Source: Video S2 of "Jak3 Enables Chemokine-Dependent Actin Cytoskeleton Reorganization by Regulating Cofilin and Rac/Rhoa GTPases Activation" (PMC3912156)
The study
The authors ask what the kinase Jak3 does when lymphocytes respond to chemokines. They compare cells lacking Jak3 activity with control cells and with cells treated with pertussis toxin, which blocks Gαi proteins, looking at cell shape, actin and its regulators.

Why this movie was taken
It is the Jak3-inhibitor condition of a set of three; the others are the DMSO control and pertussis toxin. Lymph node cells from C57BL/6 mice were pre-treated with the Jak3 inhibitor WHI-P131, placed in chamber slides at 37°C and stimulated with CCL21. The image is greyscale transmitted light with a 40× objective; there is no fluorescent marker. Images were taken every 3 s for 25 min; the printed clock is h:mm:ss. No scale bar is visible. White arrows in the late frames were added by the authors. The paper scores cells as non-polarized, polarized (lamellipodia at a leading edge) or migratory (leading edge plus a rear uropod).

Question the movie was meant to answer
With Jak3 inhibited, do lymphocytes exposed to CCL21 change shape or move, and if so, how?

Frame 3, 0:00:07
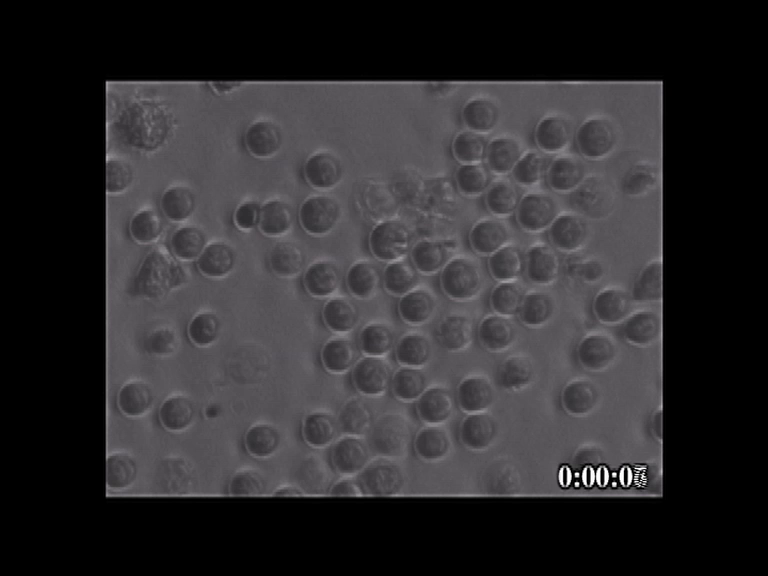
These are lymph node cells, probably mostly naive T and B lymphocytes, each a small sphere largely filled by its nucleus. Naive lymphocytes carry CCR7, the receptor for CCL21. From other work, CCR7 signals through Gαi to Rac, Rho and actin regulators: the resting cortex loosens, actin polymerizes into a lamellipodium at one side, and myosin II contraction gathers the rear into a uropod. Jak3 is best known for signalling from γc cytokine receptors, but CCL19 and CCL21 also induce Jak3 phosphorylation in T lymphocytes, and T cells lacking Jak3 home poorly to lymph nodes (PMC2738966). Here WHI-P131 tests whether its activity is needed between chemokine receptor and cytoskeleton; because a drug can have other targets, this movie alone cannot assign an effect to Jak3.

At seven seconds, the lymphocytes are overwhelmingly non-polarized: their outlines are smooth and circular, including those of cells touching neighbours, and I see no clear leading edge paired with a uropod. A short dark bar beside one cell at the granular cluster is probably cluster debris rather than a protrusion. The larger, rough-surfaced cells are probably macrophages or dendritic cells, while the pale, grainy bodies are probably dying cells or remnants, so neither should be scored as responders. Roundness this early is the expected baseline and does not yet show inhibition.

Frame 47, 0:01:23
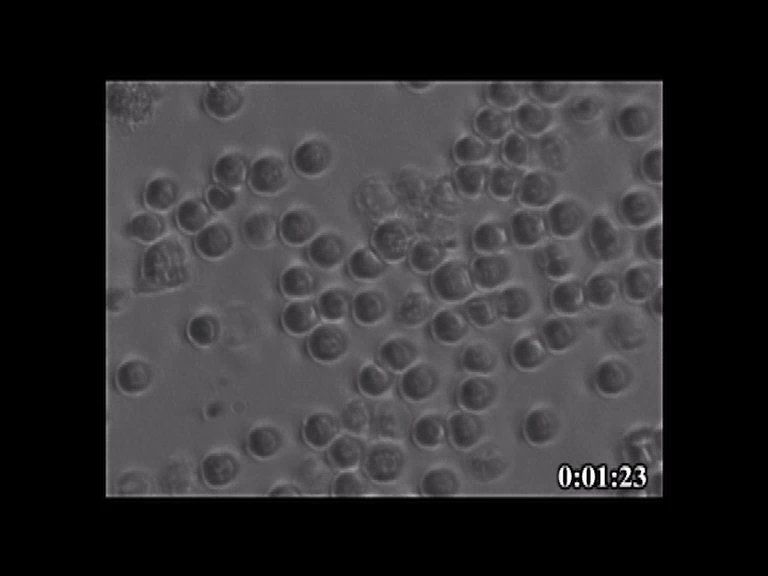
Over the first 76 seconds the lymphocytes are carried rather than migrating. Widely separated loose cells shift about one and a half cell diameters along nearly the same path, still round, while the granular cluster and several single lymphocytes hold their places. A shared direction among unpolarized cells points to fluid drift, probably from adding chemokine or warming, acting on poorly attached cells. The displacement alone would approach the several micrometres per minute known for crawling lymphocytes, so shape and direction are the better evidence.

Drifting cells gather against others and form chains. Their touching faces flatten, probably through contact and compression rather than chemokine-driven polarity. I see no convincing lamellipodium or uropod; the elongated cell among the loose cells on one side was already non-round when it entered view.

The rough-surfaced, probably macrophage-like cell broadens into a straight-edged footprint, suggesting it can still remodel its cortex. It is too early to call the lymphocytes' roundness inhibition.

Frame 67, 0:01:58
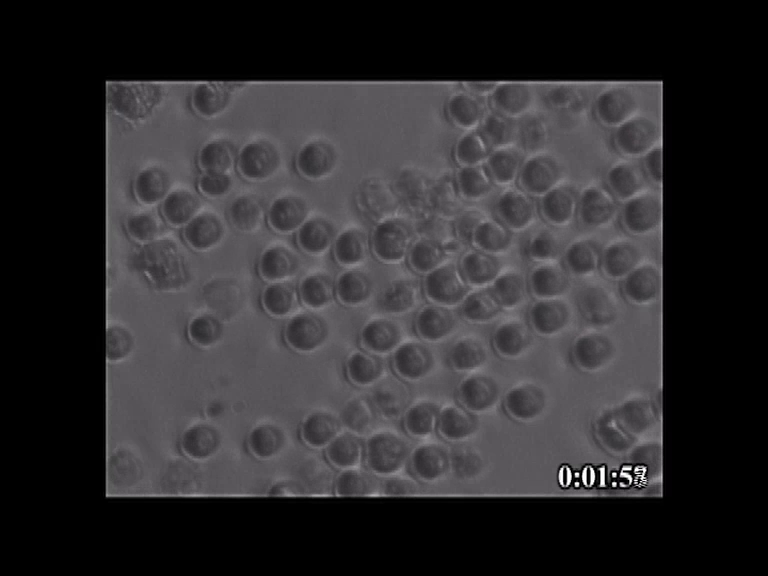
Most lymphocytes are still passive, unpolarized passengers nearly two minutes in. Loose cells travel another half to nearly one cell diameter along a shared path, while a few round cells and the granular cluster stay put, sometimes right beside a moving cell. That contrast probably reflects uneven attachment to the glass. CCR7 can activate integrins in other lymphocyte studies, but nonspecific sticking would look the same.

The elongated cell is the informative exception: it shortens from a pear shape into a blunter, rounded triangle while drifting with its neighbours. It may be retracting a protrusion, or tumbling so that a different profile shows. Either way, it develops no stable leading edge and uropod. Flattened faces elsewhere change as contacts rearrange, supporting compression over polarity.

The probably macrophage-like cell loses its broad, straight-edged base and becomes a compact, ragged block, so the earlier footprint was transient. It still changes shape under the drug, although its response to CCL21 is unknown.

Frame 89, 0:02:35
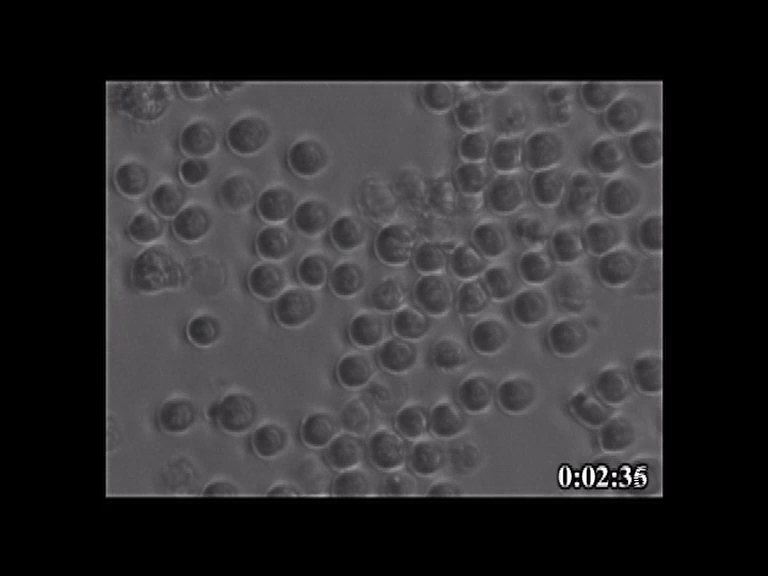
The lymphocytes remain round and passively transported at two and a half minutes, so CCL21 has produced no clear polarity yet. Loose cells again drift up to about three-quarters of a diameter along a shared path, while the lone round cell and part of the lower group stay put. One event could be mistaken for division: a blurred cell slides across a stationary lymphocyte, emerges on its far side and sharpens. It was probably suspended just above the attached cell, which supports flow over crawling.

The triangular cell drifts too, becoming narrow and mottled without forming a stable leading edge. Tumbling or deterioration now seems likelier than a chemokine response. Where a small lymphocyte separates from its neighbour, its flattened outline rounds up, as expected when compression is relieved.

The probably macrophage-like cell spreads into a flat-based dome, then rounds up in place. Its cortex probably remains active, making general paralysis by the drug less likely, though this different cell type cannot report on lymphocyte signalling.

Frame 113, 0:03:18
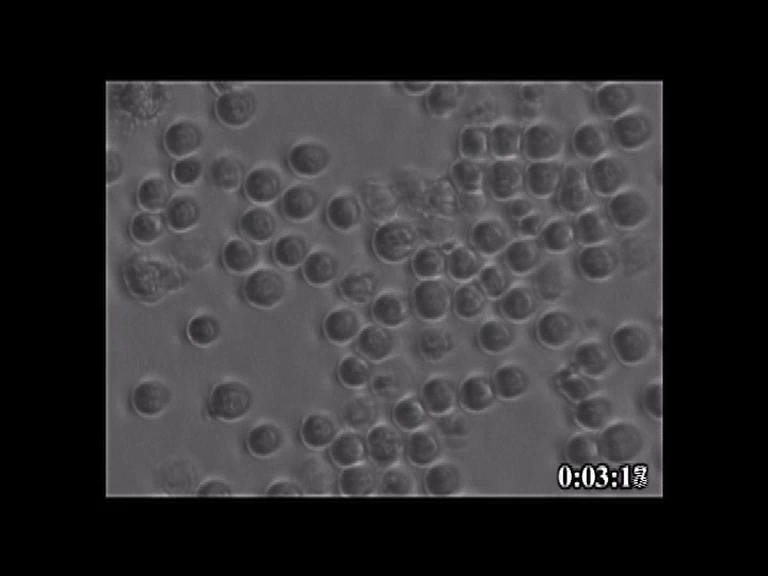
The lymphocytes remain unpolarized at 3:18 on the clock. Loose cells drift about half to one diameter along a shared path, while the lone round cell stays anchored. As the upper group packs together, its cells become squared where they touch, which fits compression better than CCL21-driven polarity.

One cell in the central group hints at cortical activity. It draws out to a taper for several seconds, then rounds up by the end. This may be a brief protrusion or a tether pulled by an attachment. Either way, it does not become a lasting leading edge with a uropod.

A mottled cell in the packed group resolves into two small bodies within about 20 seconds, and they stay side by side. They are probably fragments of a dying cell, or overlapping debris that has turned; division is unlikely for such small, irregular bodies. The narrow mottled cell nearby becomes teardrop-shaped while wedged among neighbours, so its taper is weak evidence of polarity.

The probably macrophage-like cell spreads again into a tapered footprint, repeating its in-place remodelling.

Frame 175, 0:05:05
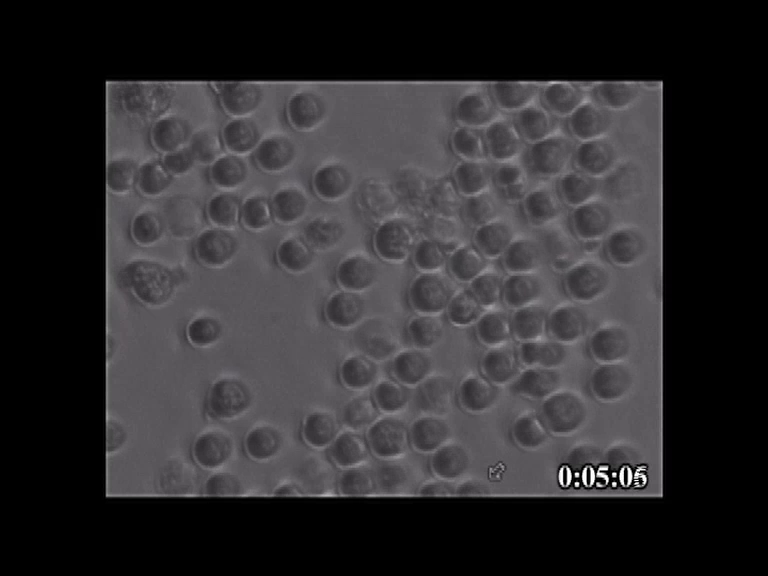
One lymphocyte now gives the clearest hint of shape change under the inhibitor. A round cell in the loose group becomes angular, then draws one side to a point and ends as a spindle shape between neighbours at 5:05. The taper shows while a gap separates it from the cells around it, so compression alone explains it poorly. Actin-driven protrusion is possible, but so are a tether to the glass or a turn in the flow. It has no clear lamellipodium opposite a uropod and drifts with its neighbours, so I would not call it migratory.

The mottled teardrop cell in the packed upper group widens into an oval, then rounds up. That reversal weakens my suggestion of deterioration and fits tumbling or a transient deformation. Squared neighbours also round up as the packing shifts, supporting compression.

Most other lymphocytes stay round nearly five minutes after the first frame. Loose cells drift about one to one and a half diameters, while the lone round cell and lower group remain anchored. Limited polarization would be consistent with inhibition, but needs the DMSO comparison.

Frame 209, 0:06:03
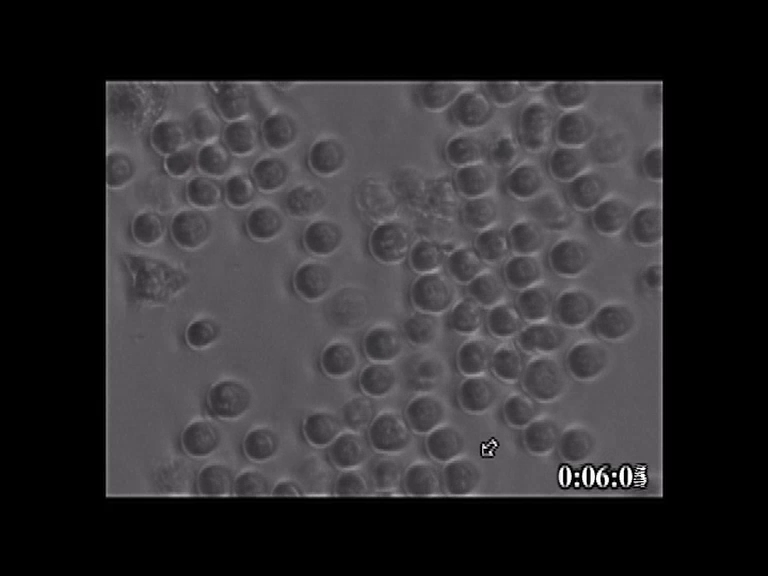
The lymphocytes still fail to build lasting polarity at six minutes, but one repeats its shape change. The spindle-shaped cell relaxes to an oval by about 5:30, draws out a point again at 5:47 to 5:54, and is nearly round by 6:03 while wedged beside a large neighbour. A second extension within a minute fits repeated weak protrusion or contraction somewhat better than a single turn in the flow; a tether remains possible, and the point does not become a stable front or uropod.

A large lymphocyte in the upper group starts nearly round, lengthens into an oblong with a paler, grainier end and keeps that form for roughly the last 30 seconds. It travels with its neighbours and shows no clear lamellipodium or uropod, so an overlapping second cell or tipping is as likely as polarization. The small two-lobed body nearby becomes a single compact, then ragged mass, which fits tumbling, dying-cell debris and further weakens division.

Loose cells drift up to about one diameter along a shared path. The lone lymphocyte stays anchored but has become slightly oval, with nothing pressing on it. The macrophage-like cell extends an angular, ragged footprint again, in place.

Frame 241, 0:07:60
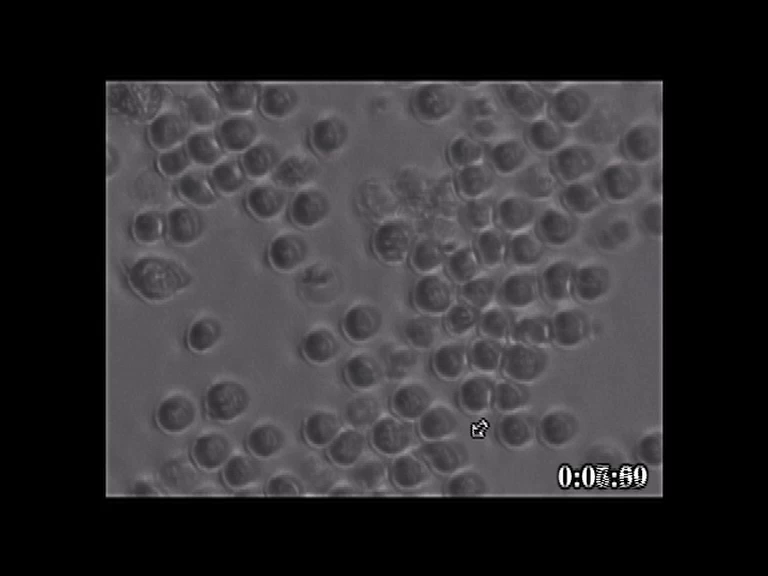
Seven minutes in, the lymphocytes still show no lasting leading edge or uropod, and their shape changes track contact and flow. Near the dense group, three separate round cells drift together into a row and flatten where they touch within about half a minute; their free margins stay curved, supporting compression over a CCL21 response. Loose cells move about one diameter along a shared path, while the lone small lymphocyte stays anchored.

The oblong lymphocyte I proposed as a candidate appears to stay elongated, but its long axis swings roughly sideways as it drifts. This favours tumbling or an overlapping pair over polarization. The anchored large lymphocyte in the lower group briefly tapers on one side, then rounds up, so any protrusion or tether was not sustained.

The probably macrophage-like cell draws up a tall, pointed footprint, then contracts into a smoother lemon shape that lasts about half a minute. Its cortex evidently still remodels, although that does not test lymphocyte signalling.

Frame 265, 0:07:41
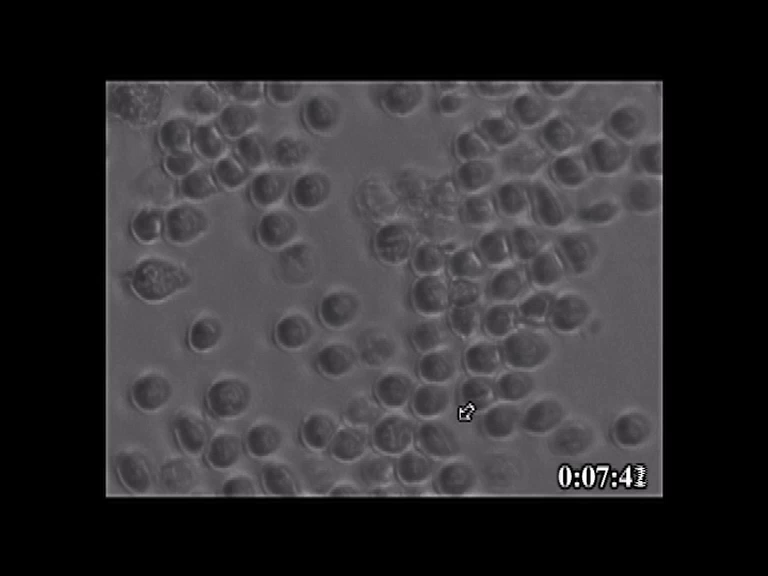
A few lymphocytes now deform in ways compression explains poorly, although none is clearly migrating. In the packed upper group, a round cell draws one side into a taper by about 7:20 and lengthens into a smooth club by 7:41. The taper begins while a gap still separates it from its closest round neighbour, and the change builds over about 20 seconds, so this is the strongest candidate so far for cortical remodelling. CCL21-driven actin assembly is possible, as are a tether, flow or tipping. No distinct lamellipodium opposes a uropod, and the cell moves with its neighbours.

At the group's free edge, a blurred, two-lobed body sharpens, briefly shows a blunt projection, then becomes spindle-shaped. It probably settled or turned into focus, so polarization is uncertain.

A few other cells become oval, but most stay round while loose ones drift about half to one diameter. This suggests limited, possibly delayed deformation without directed crawling. The probably macrophage-like cell keeps its lemon shape.

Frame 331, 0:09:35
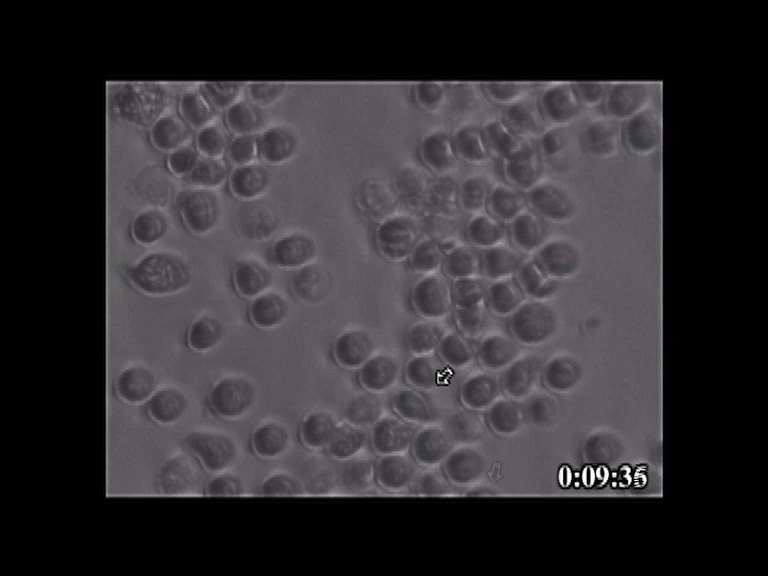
Lymphocytes deform more often now, including cells that nothing presses on, although the earlier club was transient. The club-shaped cell in the upper group shortens within about 20 seconds and is nearly round within a minute, so it was a brief protrusion, tether or tumble. The spindle at the group's free edge becomes a small, hazy round body, which favours turning or debris.

Others hold their shapes longer. One cell at that edge is successively notched, wedge-like, rod-like and oval, staying non-round for over a minute without settling on a front and rear. In the lower group, the lymphocyte that the authors' arrow has followed since it entered view becomes wedge-shaped by about 8:50 and a tapered spindle by 9:35, though neighbours touch it. Nearby, a roughly round loose cell turns triangular, then pear-shaped with one drawn-out end over the last half minute. The loose cells near the macrophage-like cell also become oval or angular, and the lone anchored lymphocyte remains slightly oval without moving. Tumbling cannot easily explain a lasting change in a fixed cell, so weak cortical remodelling is likely.

None pairs a clear lamellipodium with a uropod. Loose cells shift up to about two diameters along a shared path.

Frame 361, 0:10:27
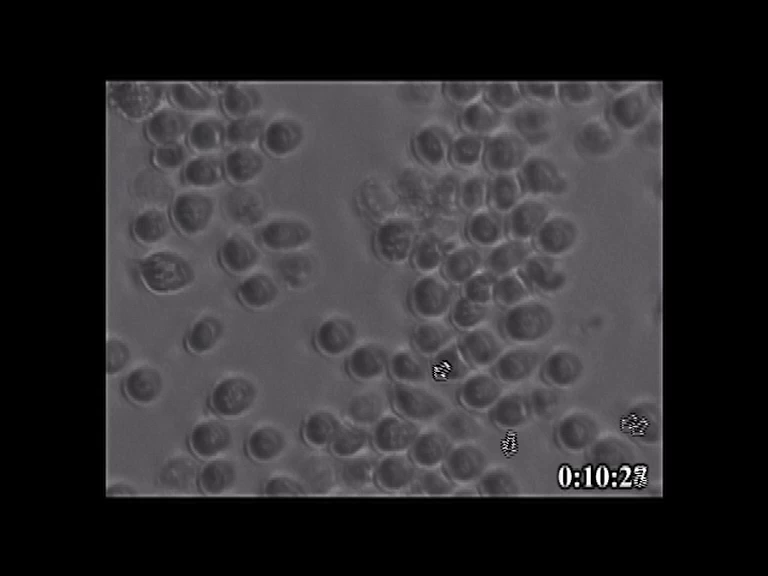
A few lymphocytes now keep an elongated form, so shape change is not abolished under the inhibitor, but I see no directed crawling. The spindle in the lower group, which the authors' first arrow follows, stays elongated throughout and is at its longest at the end, without a clear lamellipodium. The lone anchored lymphocyte is now plainly oval, about 1.3 times as long as wide, having been almost circular early on. It neither drifts nor touches another cell, so flow, tumbling and compression explain its change poorly; it has probably remodelled its cortex in place.

At the free edge of the upper group, an oval cell already pointed on its open side develops a blunt knob there by about 10:10 and keeps it until 10:27 while drifting with its neighbours: a weak protrusion, an early uropod or a bleb. Just below, a rod-like cell and a smaller body appear as one hooked form, which two overlapping cells would also produce. The pear-shaped cell beside the lower group rounds up within about 12 seconds, so it was not stably polarized. An oval cell in the loose group lengthens late.

Loose cells drift about two-thirds of a diameter together.

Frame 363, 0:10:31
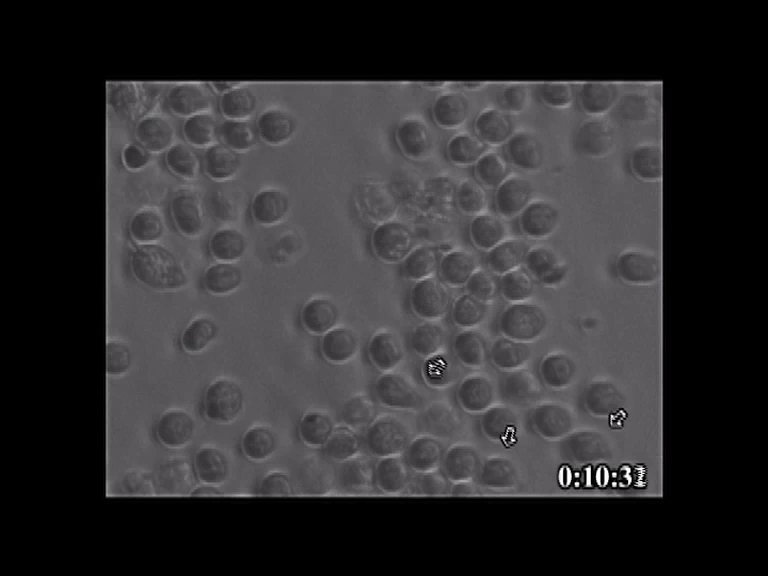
The recording appears to be cut here, so the lymphocytes' rearrangement should not be read as four seconds of behaviour. Loose cells jump most of a diameter, many times their usual step, the focus changes and a new cell appears at the field's edge, although the clock advances by only about four seconds. Gaps now separate cells that were pressed together, and several look rounder, as expected when contact is relieved, but the time this took is unknown. The knobbed cell at the upper group's free edge cannot be followed with confidence across the cut, so I cannot say whether its knob retracted. The hooked form now looks like a round cell beside a smaller dark body, supporting overlap.

Two shapes survive the interruption, which makes them more convincing. The arrow-followed spindle in the lower group is now a pear with a broad body and one narrow end, in more open space; this resembles a cell with a uropod, although a tether is possible and no lamellipodium is resolved. The lone lymphocyte stays oblong and shows a slight waist, almost in its old place. The probably macrophage-like cell has a broader, tapered footprint, so it continued to remodel.

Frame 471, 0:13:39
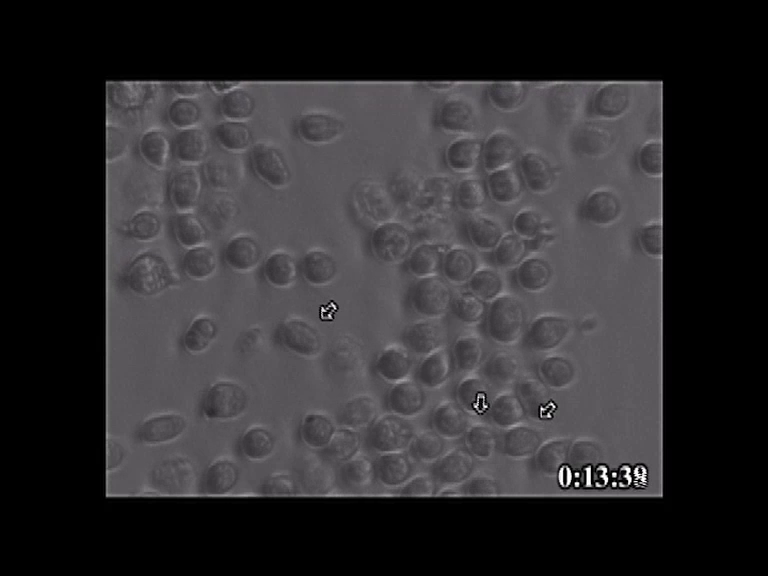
Some lymphocytes now hold elongated shapes in open space, so the inhibitor has not abolished polarization, though I see no crawling I can separate from drift. The clearest case is the arrow-tracked cell moving out of the lower group toward the loose row. From about 10:40 to 12:20 it has a rounded body leading and one narrow tail trailing its path; it then becomes a spindle and shortens to a plump oval by about 13:30. A tail at the rear for well over a minute resembles a uropod gathered by actomyosin, although a tether would look similar and no flat lamellipodium is resolved. It shifts about three diameters, much like its round neighbours in the row, so it is still being carried: polarized perhaps, but without effective traction.

A second arrow-tracked cell in the lower group goes from angular to a lens-shaped spindle by about 12:20, then rounds up. The lone anchored lymphocyte stays oblong with a waist, without moving. A cell near the lower group, tapered by 12:26, lengthens into a rod, and isolated cells near the granular cluster become club- or lemon-shaped.

The hooked pair grows a frilly margin, probably blebbing or ruffling; a focus shift after about 12:10 makes such surface detail less certain.

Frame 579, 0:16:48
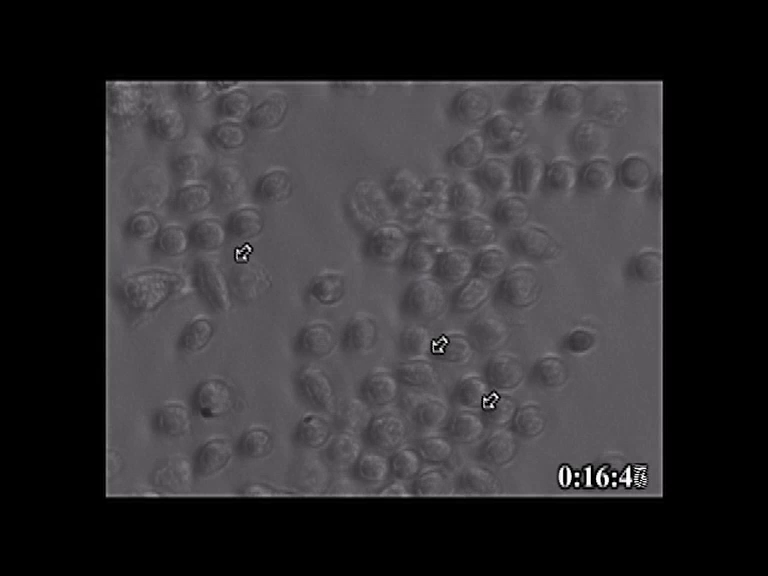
A subset of lymphocytes is now elongating repeatedly or for minutes, so the inhibitor leaves some capacity to reshape the cortex without producing visible crawling. The arrow-tracked cell beside the loose row goes from plump oval to club-shaped by about 14:40, reaches the probably macrophage-like cell and becomes a narrow spindle there by 16:48. It travels about two diameters, close to its round neighbours in the row, so drift explains most of its displacement. Its last narrowing may reflect actomyosin, contact with the larger cell, or turning edge-on.

The pear-shaped cell at the open edge of the central group keeps its taper on the same outward side for three minutes, which argues against simple tumbling. Still, it drifts sideways to that taper, like a round cell beside it, without a clear lamellipodium opposite a uropod. An arrow-marked lower-group cell also elongates, then becomes an angular oblong, though neighbours may press on it.

The rod near the lower group shortens within about 30 seconds. Most other lymphocytes remain roughly round.

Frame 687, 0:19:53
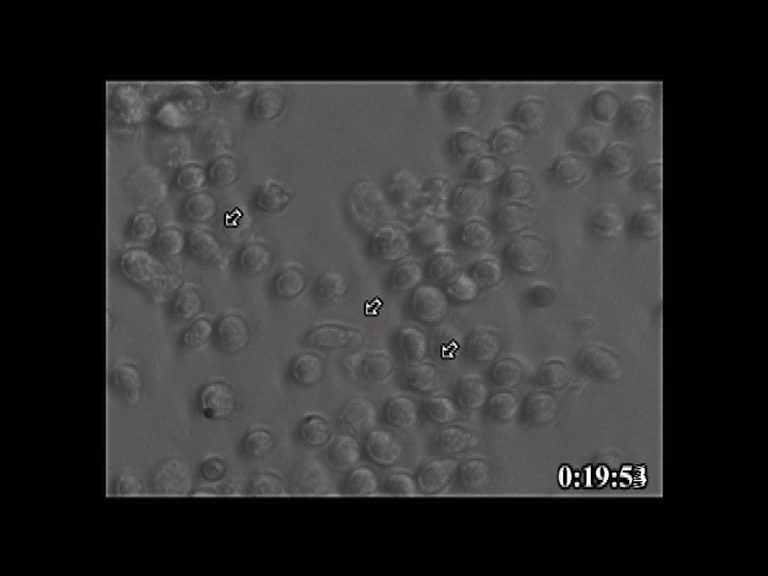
Under the inhibitor, some lymphocytes reshape their cortex in cycles, but without productive crawling that I can separate from drift. The arrow-tracked cell below the central group is the strongest case: it goes from an oblong to a tapered spindle by about 17:15, shortens by 17:35, stretches into a long, wavy form from about 18:00 to 18:35, shortens to a plump oval by 18:44, then lengthens into a rod by 19:40. The last stretch takes nearly a minute in open space with its axis almost unchanged, so compression is unlikely and tumbling less likely. Repeated protrusion and actomyosin contraction probably drive it. Its narrower trailing end at 19:53 resembles a uropod, but no clear lamellipodium opposes it, and it travels a little over two diameters, close to the drift.

The spindle beside the macrophage-like cell plumps up, leaving a small knob trailing its drift, then draws out a tail again by the end: a weak uropod or a tether. The lower-group arrow-tracked cell stretches into a long crescent around 19:00, then largely rounds up. The pear at the central group's open edge keeps its outward taper until about 19:10, then becomes a blunt oblong, so its asymmetry was long-lived though not permanent.

